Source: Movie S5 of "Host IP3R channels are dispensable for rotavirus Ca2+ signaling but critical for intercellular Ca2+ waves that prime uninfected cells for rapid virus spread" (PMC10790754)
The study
The authors infect cultured cells with rotavirus and use live imaging and virus growth assays to ask what the host IP3 receptor (IP3R), a calcium release channel of the endoplasmic reticulum, contributes to calcium signaling and infection.

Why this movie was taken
It compares infection over time in two MA104 (vervet monkey kidney) lines. Left panel, parental MA104; right panel, MA104-IP3R-TKO, with all three IP3R genes knocked out by CRISPR/Cas9. All cells express the cytosolic calcium sensor GCaMP6s (green, brighter when calcium rises). The virus is SA11-mRuby, which makes red mRuby in infected cells; red over green can look orange or yellow. Trypsin is present; it cleaves the viral spike protein, which is needed for new virus to infect further cells. Printed clock 3.1 to 21.7 hours, roughly 5 min per frame if evenly spaced; the related figure gives about 30 to 45 h after infection, so the clock's zero is uncertain. Scale bars 50 µm.

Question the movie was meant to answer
Where and when does the virus reporter appear in each cell line, and do the two lines differ?

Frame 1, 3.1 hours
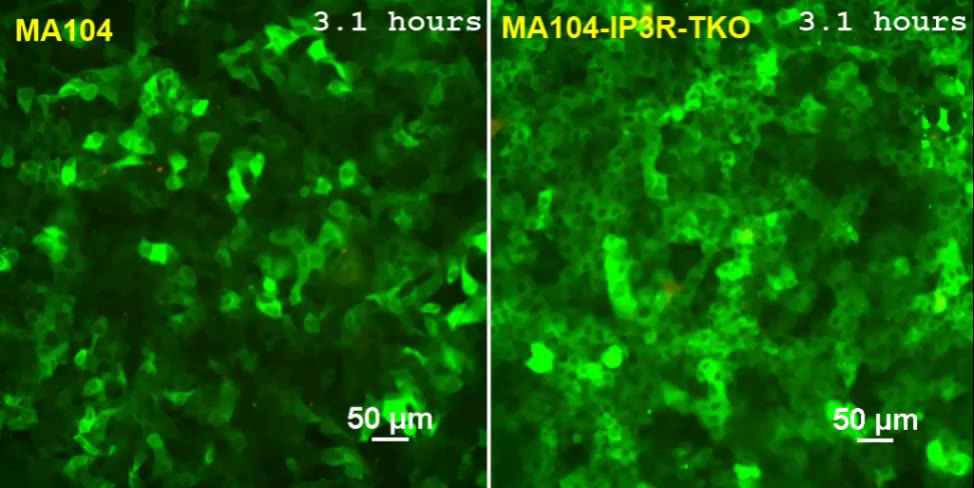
Two living sheets of MA104 kidney epithelial cells are being compared as hosts for rotavirus, one with IP3 receptors and one without. Normally, a stimulus acting through phospholipase C makes IP3, which opens these receptors and releases ER calcium into the cytosol. Earlier work showed that rotavirus NSP4 forms a calcium-conducting channel (PMC5335360), and that infected cells release ADP, which acts on P2Y1 receptors of uninfected neighbours to drive calcium waves (PMC7891116). The knockout should block that relay while leaving the NSP4 leak possible, and in the study's companion movie added ADP lights up nearly every parental cell but no knockout cell. The test is whether infection still builds up and spreads. Trypsin allows new virions to infect further cells, and mRuby marks cells making viral protein.

At this point neither sheet shows widespread reporter expression. One parental cell carries a faint mRuby haze and a second, about 110 µm away, an even fainter one, probably early infection; a few specks much smaller than a cell are probably debris. The knockout sheet has mRuby in a few isolated cells, at its edges and near its centre. Low mRuby does not exclude infection, because the reporter must be made and mature first. GCaMP6s fills the cytosol around darker nuclei and varies widely between cells. The knockout sheet is brighter overall, but one frame cannot separate higher calcium from more sensor or denser cells.

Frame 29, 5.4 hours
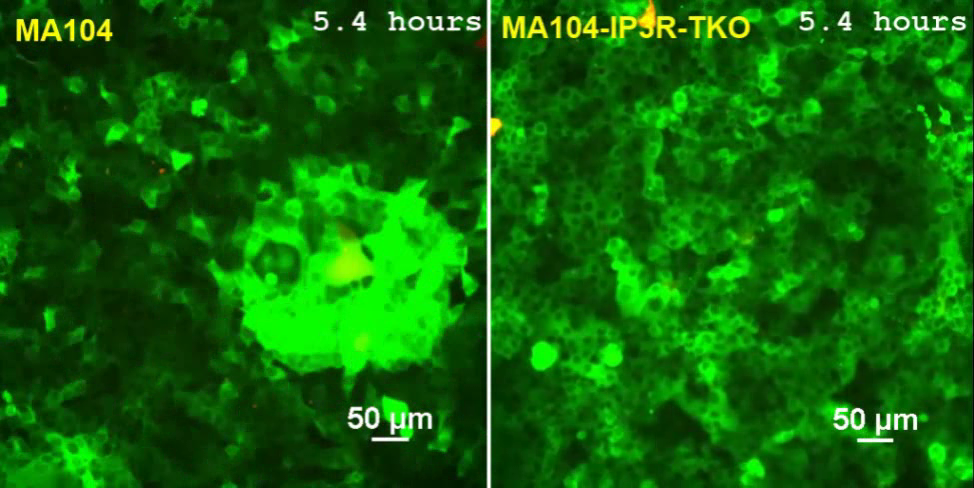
Infected parental cells are now setting off calcium signals in their neighbours. The cell with faint mRuby raises its GCaMP6s by 3.8 hours, a few adjoining cells join it at 4.2, and a patch about 125 µm across lights up at 4.3. From then on the neighbours respond in separate waves with rests between: one about 220 µm wide at 4.8 hours is gone by 4.9, and patches about 300 µm across fill the surroundings from 5.2 to 5.4. Only two cells inside them clearly carry mRuby, so most responders show no viral protein, which fits ADP released by infected cells driving IP3R release. The patch at 5.1 centres on the second mRuby-positive cell instead, so both probably act as sources. Another patch at the sheet's lower edge comes at 3.5 and is gone by the next frame.

The knockout cells also become infected: mRuby brightens in cells at the sheet's edges and in one central cell, which loses it abruptly between 4.8 and 5.0 hours, probably by lysis or detachment. Their neighbours do not light up together, and the same cells mostly stay bright, whereas parental cells flicker.

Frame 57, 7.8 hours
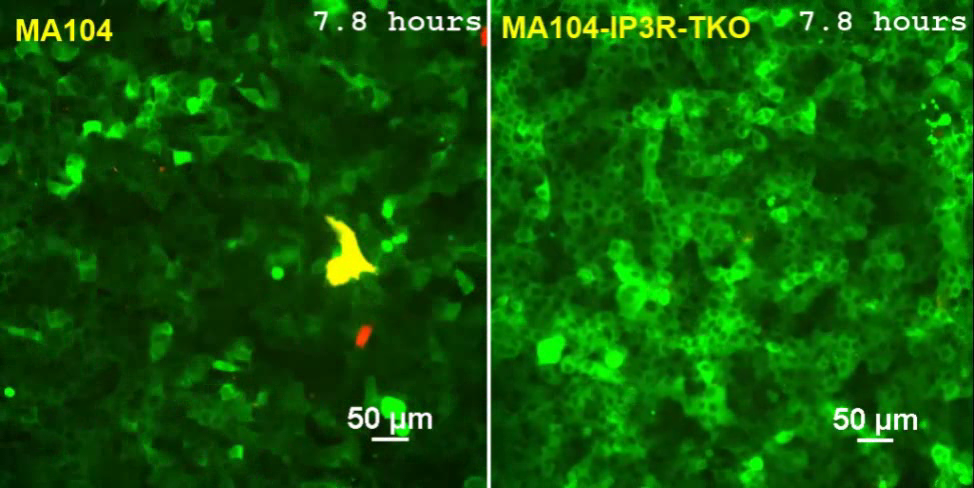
The parental source keeps firing repeated, separate calcium waves while it makes more viral protein. Its neighbours are nearly quiet at 5.5 hours, then patches 300 to 400 µm across light up at 5.6, 5.8, 6.1, 6.3 and 6.5, most of them gone within about five minutes. The responses shrink to a few adjoining cells and stop around 6.7 to 7.0, when the source's own GCaMP6s also dips. Small patches return from 7.1 to 7.3, and at 7.5 the widest wave yet, roughly 400 to 500 µm across, surrounds the source, fades at 7.6 and is over by 7.8. The responders remain without visible mRuby, strengthening the case that they were signalled to, though reporter lag cannot exclude early infection. The repeated full recovery fits pulsed ADP release; the lull could also reflect desensitised receptors or depleted ER stores.

The second infected cell gains mRuby with little GCaMP6s between waves, so viral protein and calcium signal need not rise together. A separate patch fires at the lower edge, from 5.4 to 5.8 and again at 7.0 to 7.4, its source perhaps outside the field.

In the knockout, the two brightest edge-infected cells lose their signal, one by about 6.6 hours and the other between 6.7 and 7.8, probably through lysis or detachment, without a visible neighbour response. No new bright mRuby cell appears there.

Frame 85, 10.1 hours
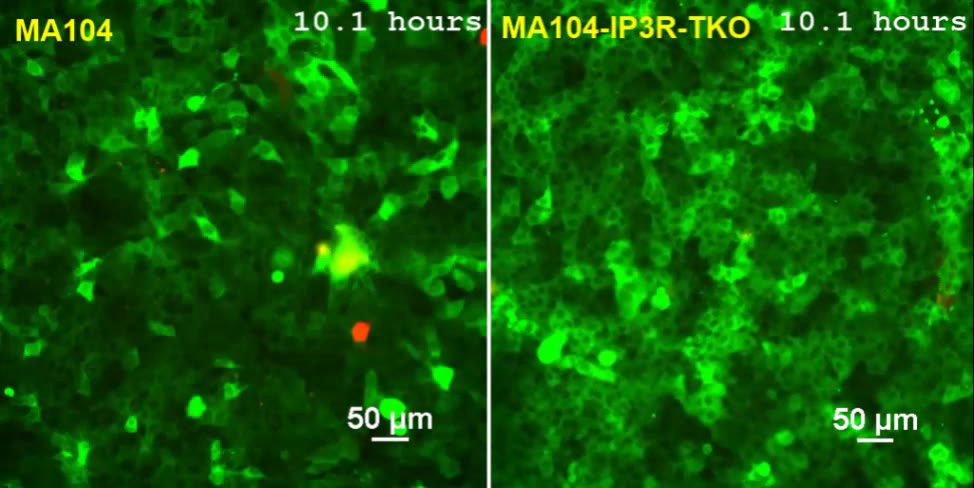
The main infected parental cell is now probably dying or being pushed out of the sheet. By 8.2 hours it contracts, while adjoining cells with high GCaMP6s reach around it like a closing rosette. It then blurs, loses much of its mRuby signal, and by 9.3 hours a small mRuby-bearing piece lies beside it. The blur suggests it has lifted above the sheet, so the dimming may be partly loss of focus rather than leakage. Its wide waves have stopped, and only its immediate neighbours still flare.

Other sources take over signalling: at 8.9 hours a block of cells about 240 µm across flares beside an mRuby-positive cell at the field's edge, is quiet by 9.0, and partly recurs at 9.3 and 9.7. At 9.8 a patch about 100 µm across also lights up around the second infected cell. Faint mRuby emerges about 250 µm from the dying cell, probably a newly expressing cell, though calcium waves need not have helped infect it.

In the knockout, mRuby slowly strengthens in a few edge cells with no wave around them, so viral expression proceeds without IP3R.

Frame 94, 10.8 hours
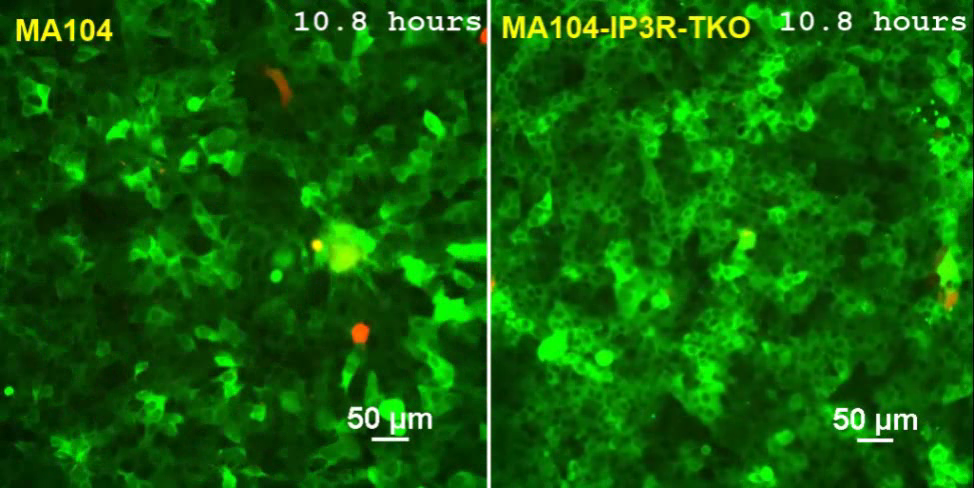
The parental cell in which mRuby had just emerged now appears to be a calcium-wave source, supporting the view that it is infected rather than background. At 10.2 hours a wave nearly 400 µm across lights up on all its open sides. By 10.3 only cells along one side are still bright, either clearing late or firing again, and about five minutes later they too are quiet. At 10.4 a smaller patch, about 130 µm across, flares mostly on the other side and partly persists at 10.5; weak responses cover the first side at 10.6 and 10.8. Cells refractory after the large wave could explain the smaller, alternating patches, but sampling is too sparse to tell. The source's mRuby climbs steadily, while its responders show none. Cells near the dying cell flare at the end, their trigger unclear.

In the knockout, a cell overlapping faint mRuby at the sheet's edge raises GCaMP6s after 10.4 and stays high, and a central mRuby-positive cell brightens more gradually. Neither recruits a patch of neighbours. An IP3R-independent rise fits NSP4 leak with store-operated calcium entry, which earlier work found sustains rotavirus calcium spikes (PMC6658527), so the knockout seems to lose the relay rather than the infected cell's own signal.

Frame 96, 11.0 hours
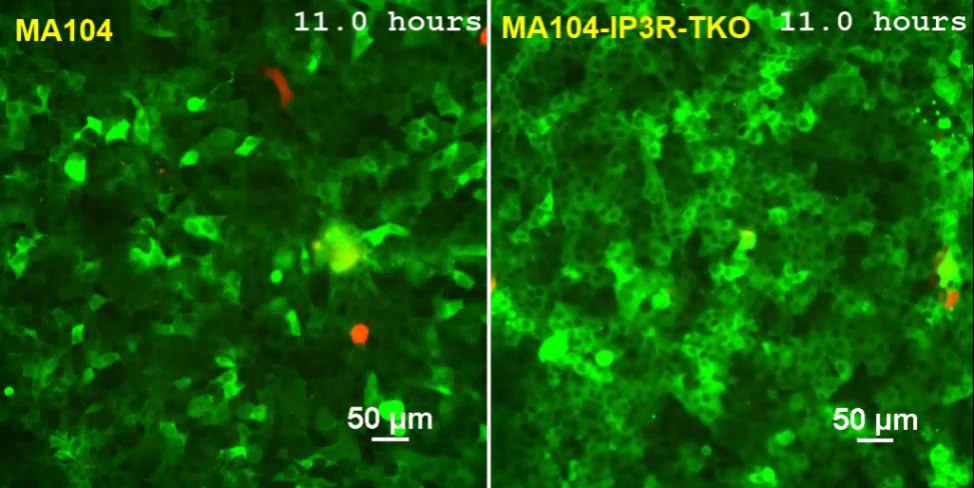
The newly infected parental cell now sets off the largest calcium wave so far. At 10.9 hours a patch about 520 µm wide, cut off by the field's edge, lights up around this mRuby-positive cell and almost saturates GCaMP6s. By 11.0 it has collapsed to baseline, while the source keeps its mRuby and its neighbours still show none. Such a brief, roughly radial response fits a burst of ADP spreading from the source and opening IP3R, after which ER and plasma-membrane pumps clear the calcium. The peak and spread fall between frames.

The wave includes both sides that had flared alternately over the preceding half hour, so those cells had recovered quickly; this weakens refractoriness as the reason for the alternation and suggests that release varies in size or direction. The wave stops near the dying cell, whose detached piece dims by 11.0, through leakage or loss of focus.

The knockout produces no wave: its mRuby-positive edge and central cells persist among essentially unchanged neighbours.

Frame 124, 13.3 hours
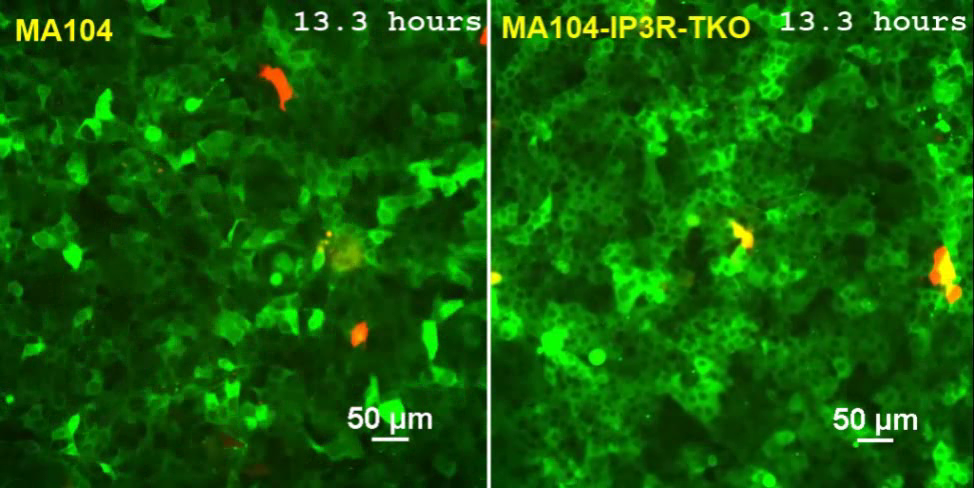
Parental infected cells keep signalling in bursts, and at 12.9 hours two regions fire at once. A patch roughly 280 µm across lights up around the upper mRuby-positive cell, mostly on one side, and the source's own GCaMP6s rises with it. Another patch fires at the lower edge, separated by quiet cells, and widens to about 400 µm at 13.0 after the upper one has gone, so two sources probably released ADP independently. Faint mRuby shows within the lower patch's area by 13.3. That place is roughly 275 µm along the edge from the patches of 5.4 to 7.4 hours but matches the brief one at 3.5, so the source there may be long infected; cells signalled earlier and now infected remain possible. At 13.3 the second infected cell also becomes a clear source: its GCaMP6s rises and a patch about 185 µm across lights up around it for one frame. The upper source's mRuby climbs throughout. The dying cell fades and small mRuby-bearing fragments gather beside it, consistent with continuing breakdown.

In the knockout, mRuby strengthens markedly in the central and edge cells while their GCaMP6s stays high. Faint mRuby also emerges beside a bright cluster, yet no wave appears. Viral protein thus accumulates without IP3R, though only in a few cells.

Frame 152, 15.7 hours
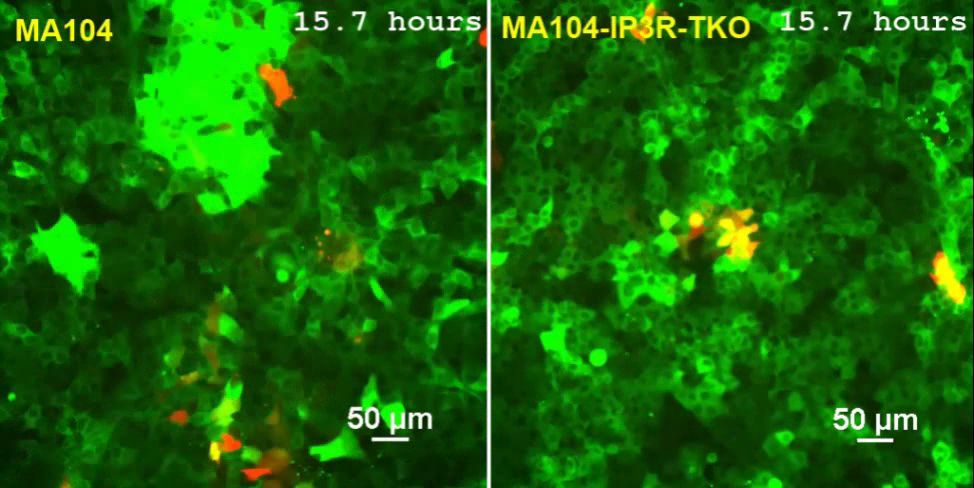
Infection now appears to be spreading locally in both sheets, probably as a second round from cells infected earlier. Around the parental lower focus, a wave over 300 µm wide fires at 13.8 hours and responses recur at 14.0 and 14.2. At 14.8 the largest wave so far, about 580 by 440 µm, covers much of the sheet's lower part, collapses within one frame and partly returns at 14.9. mRuby emerges in about ten cells by 15.7, in a band reaching about 250 µm into the sheet, and faintly in cells beside the upper source. These cells lie where waves passed, so signalling may have primed them, but nearness to released virus would also explain it. Earlier responders here may already have been infected, given reporter lag.

The second infected cell gains GCaMP6s and becomes lobed by 14.8, shrinks by 15.2 and is almost gone by 15.7, consistent with lysis or detachment. The upper source raises GCaMP6s with a wave about 300 µm across beside it at 14.4, and cells on its flank flare again at 15.2 and more widely at 15.7.

In the knockout, the central mRuby-positive cells become a compact cluster of several, with high GCaMP6s but no surrounding wave, and mRuby appears at the upper edge. Local spread therefore does not require IP3R; the two sheets now carry similar mRuby-positive areas, though the parental focus reaches farther.

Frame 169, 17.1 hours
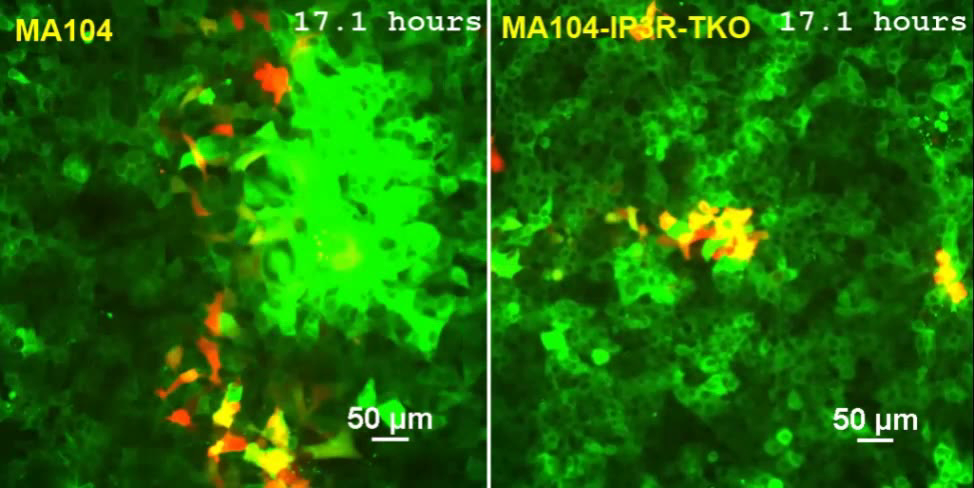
The parental sheet has moved from one or two wave sources to many. By 16.2 hours three or four separate patches fire together, at 16.4 one response reaches across most of its upper half, and at 17.1 another extends about 400 µm. The upper source's GCaMP6s rises with the 16.2, 16.4 and 16.8 responses but not the last, so another infected cell may have triggered that one. New mRuby-positive cells are scattered down the strip between the upper source and lower focus, nearly joining them. Many lie where waves repeatedly passed, so some earlier responders may have been infected before their reporter matured. Round areas ringed by curved cells become prominent after 16.4, probably sheet lifting.

In the knockout, the central focus grows to perhaps a dozen or more largely contiguous cells with high GCaMP6s, and an edge cluster rounds up by 17.1, but no wave appears. Infection passes between near neighbours without IP3R. The parental mRuby-positive area, until now no larger than the knockout's, overtakes it during this interval, and its band is longer and more dispersed, consistent with waves aiding spread, though several independent sources could also explain it.

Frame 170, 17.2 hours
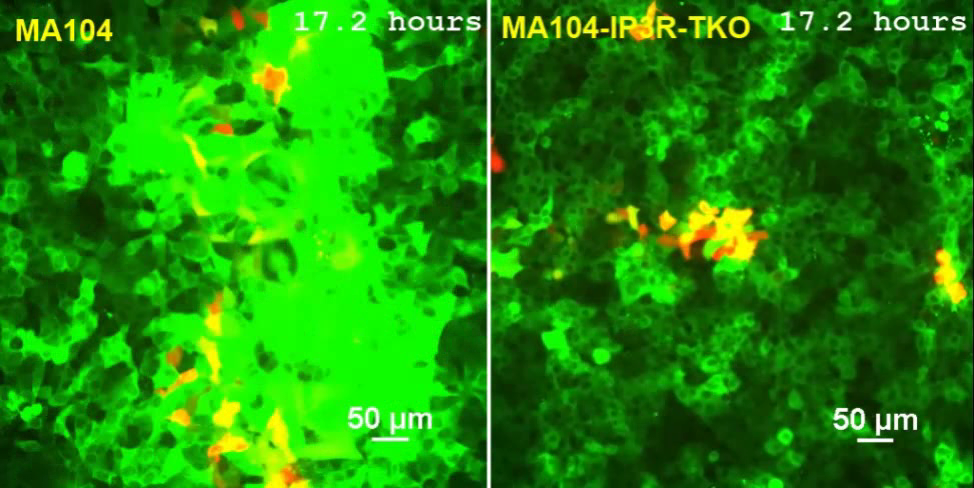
The parental sheet now fires almost as one: within a single sampling step, GCaMP6s comes close to saturation along essentially the whole length of the field, about 690 µm, and up to about 470 µm across. Bright cells rise from about 16 to 44 percent of the field, the largest response so far. It newly includes the quiet strip between the upper wave and the lower infected focus, and a separate lobe beside the upper source. Cells on the upper wave's outer flank have meanwhile dimmed, so this is partly a new response rather than simple growth of the last. Several infected cells probably released ADP at nearly the same time, though one wave triggering release by others would look alike here.

Many mRuby-positive cells, including the upper source, gain GCaMP6s with their neighbours. Infected cells therefore probably retain releasable ER calcium and may respond to waves as well as start them. A few stay mRuby-dominant, and scattered dark cells inside the wave do not respond, perhaps lacking receptor or sensor.

The knockout sheet is essentially unchanged: its infected clusters keep high GCaMP6s among quiet neighbours.

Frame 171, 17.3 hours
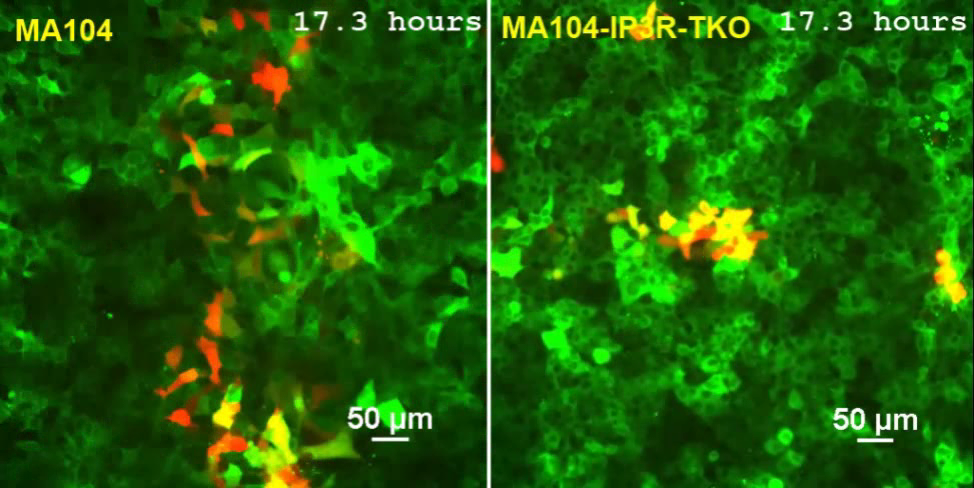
The parental cells clear almost all of this calcium within one sampling step. GCaMP6s falls from saturation to near baseline along nearly the whole sheet, and cells beside the infected strip that had been only moderately bright dim too, so the response probably reached beyond its saturated core. Pumps at the ER and plasma membrane evidently still work in most responders. A patch roughly 100 by 150 µm stays bright next to the dying cell's remains, either clearing late or freshly triggered.

The infected cells now divide into two states. The upper source and much of the strip lose GCaMP6s but keep mRuby, so their rise was largely transient, as in a wave response. Several cells in the lower focus stay high in both, fitting sustained NSP4-driven calcium elevation. mRuby-positive cells seen again between them were probably masked by the wave rather than newly infected.

In the knockout, infected clusters keep high GCaMP6s; one cell near the central focus brightens alone, without recruiting neighbours.

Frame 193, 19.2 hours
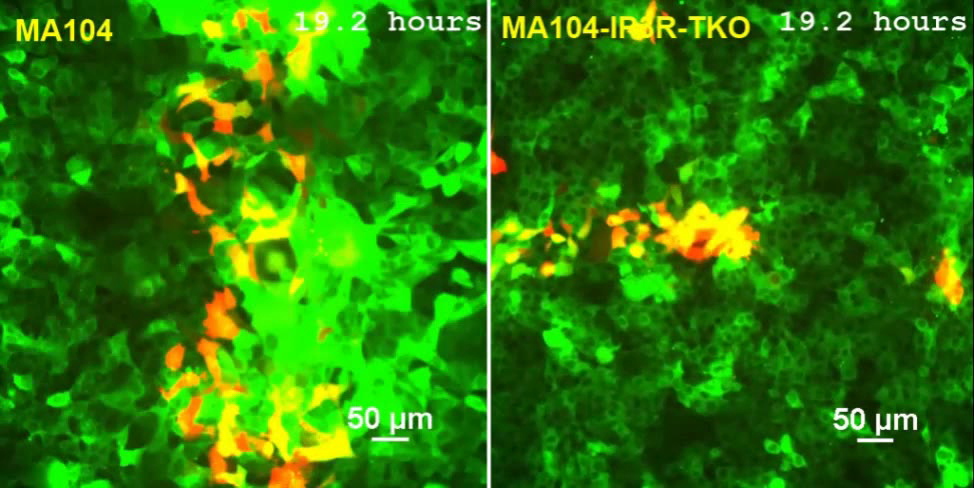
Parental infected cells now drive waves at most sampled moments, in a shifting territory, with short rests such as 18.5 and 18.7 hours. A wave nearly 600 µm long runs beside and through the infected strip at 17.6. Patches then fire at opposite ends at 17.9, beside and across the upper strip at 18.2 to 18.6, lower on one flank at 18.9, and across the opposite flank at 19.2. Many sources probably release ADP independently while flanking cells recover between bursts. The upper source gains GCaMP6s at the end of 17.3 hours, rounds up by 17.5 and shrinks by 17.9, probably dying, yet waves continue nearby. mRuby strengthens in cells curving around the round dark areas, so the strip becomes nearly continuous and its mRuby-positive area roughly doubles.

In the knockout, infection extends more slowly and without waves. Compact mRuby-positive cells, some already high in GCaMP6s at 17.3, fill the 200 µm or so between one edge and the central focus. This scattered spread shows that dispersed infection does not require IP3R, though virus from outside the field may contribute.

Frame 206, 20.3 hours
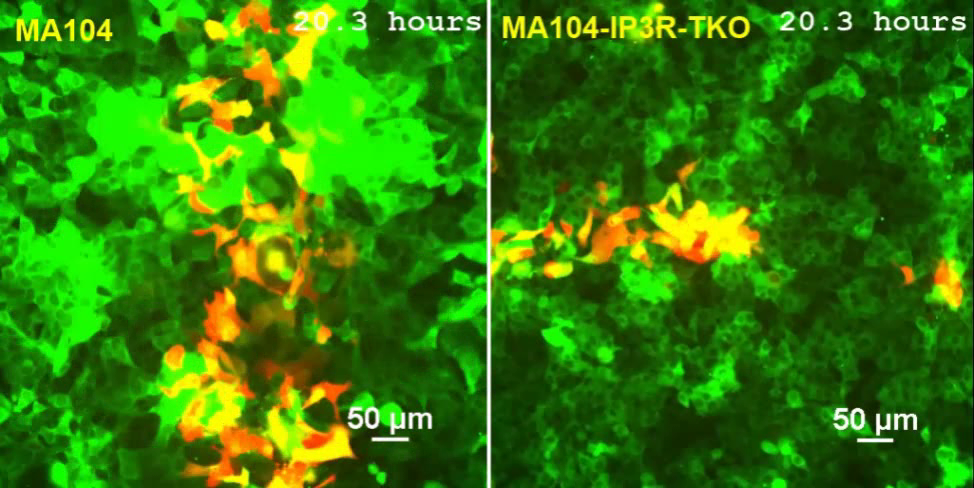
Parental waves still come in bursts with pauses: the sheet is nearly quiet at 20.1 hours, then by 20.3 patches fire on both flanks of the upper strip, together spanning about 450 µm, and in the lower focus. The clearest single source appears at 19.7, when a patch about 100 µm across lights up around one small mRuby-positive cell, is gone by 19.9, and fires again over about 200 µm at 20.0, as expected if pulses of ADP from that cell open its neighbours' IP3R. Another patch at 20.3 contains no visible mRuby; its source may be pre-reporter, out of focus or outside the field. The infected strip mostly thickens and fills in, its mRuby-positive area growing by about 40 percent.

In the knockout, infection advances cell by cell. Cells beside the central focus and the far edge cluster show high GCaMP6s at 19.2 and become mRuby-dominant by 20.3, so calcium elevation can precede strong reporter expression without IP3R. An upper-edge cluster gains GCaMP6s and then loses its mRuby by 19.9, probably through lysis or detachment, and no neighbours respond. Elsewhere, for one frame at 19.9, a patch about 100 µm across brightens around debris with only a faint mRuby spot. This is the one wave-like event in the knockout; a rupturing cell with calcium entry around it, or glare from released sensor, could explain it without IP3R.

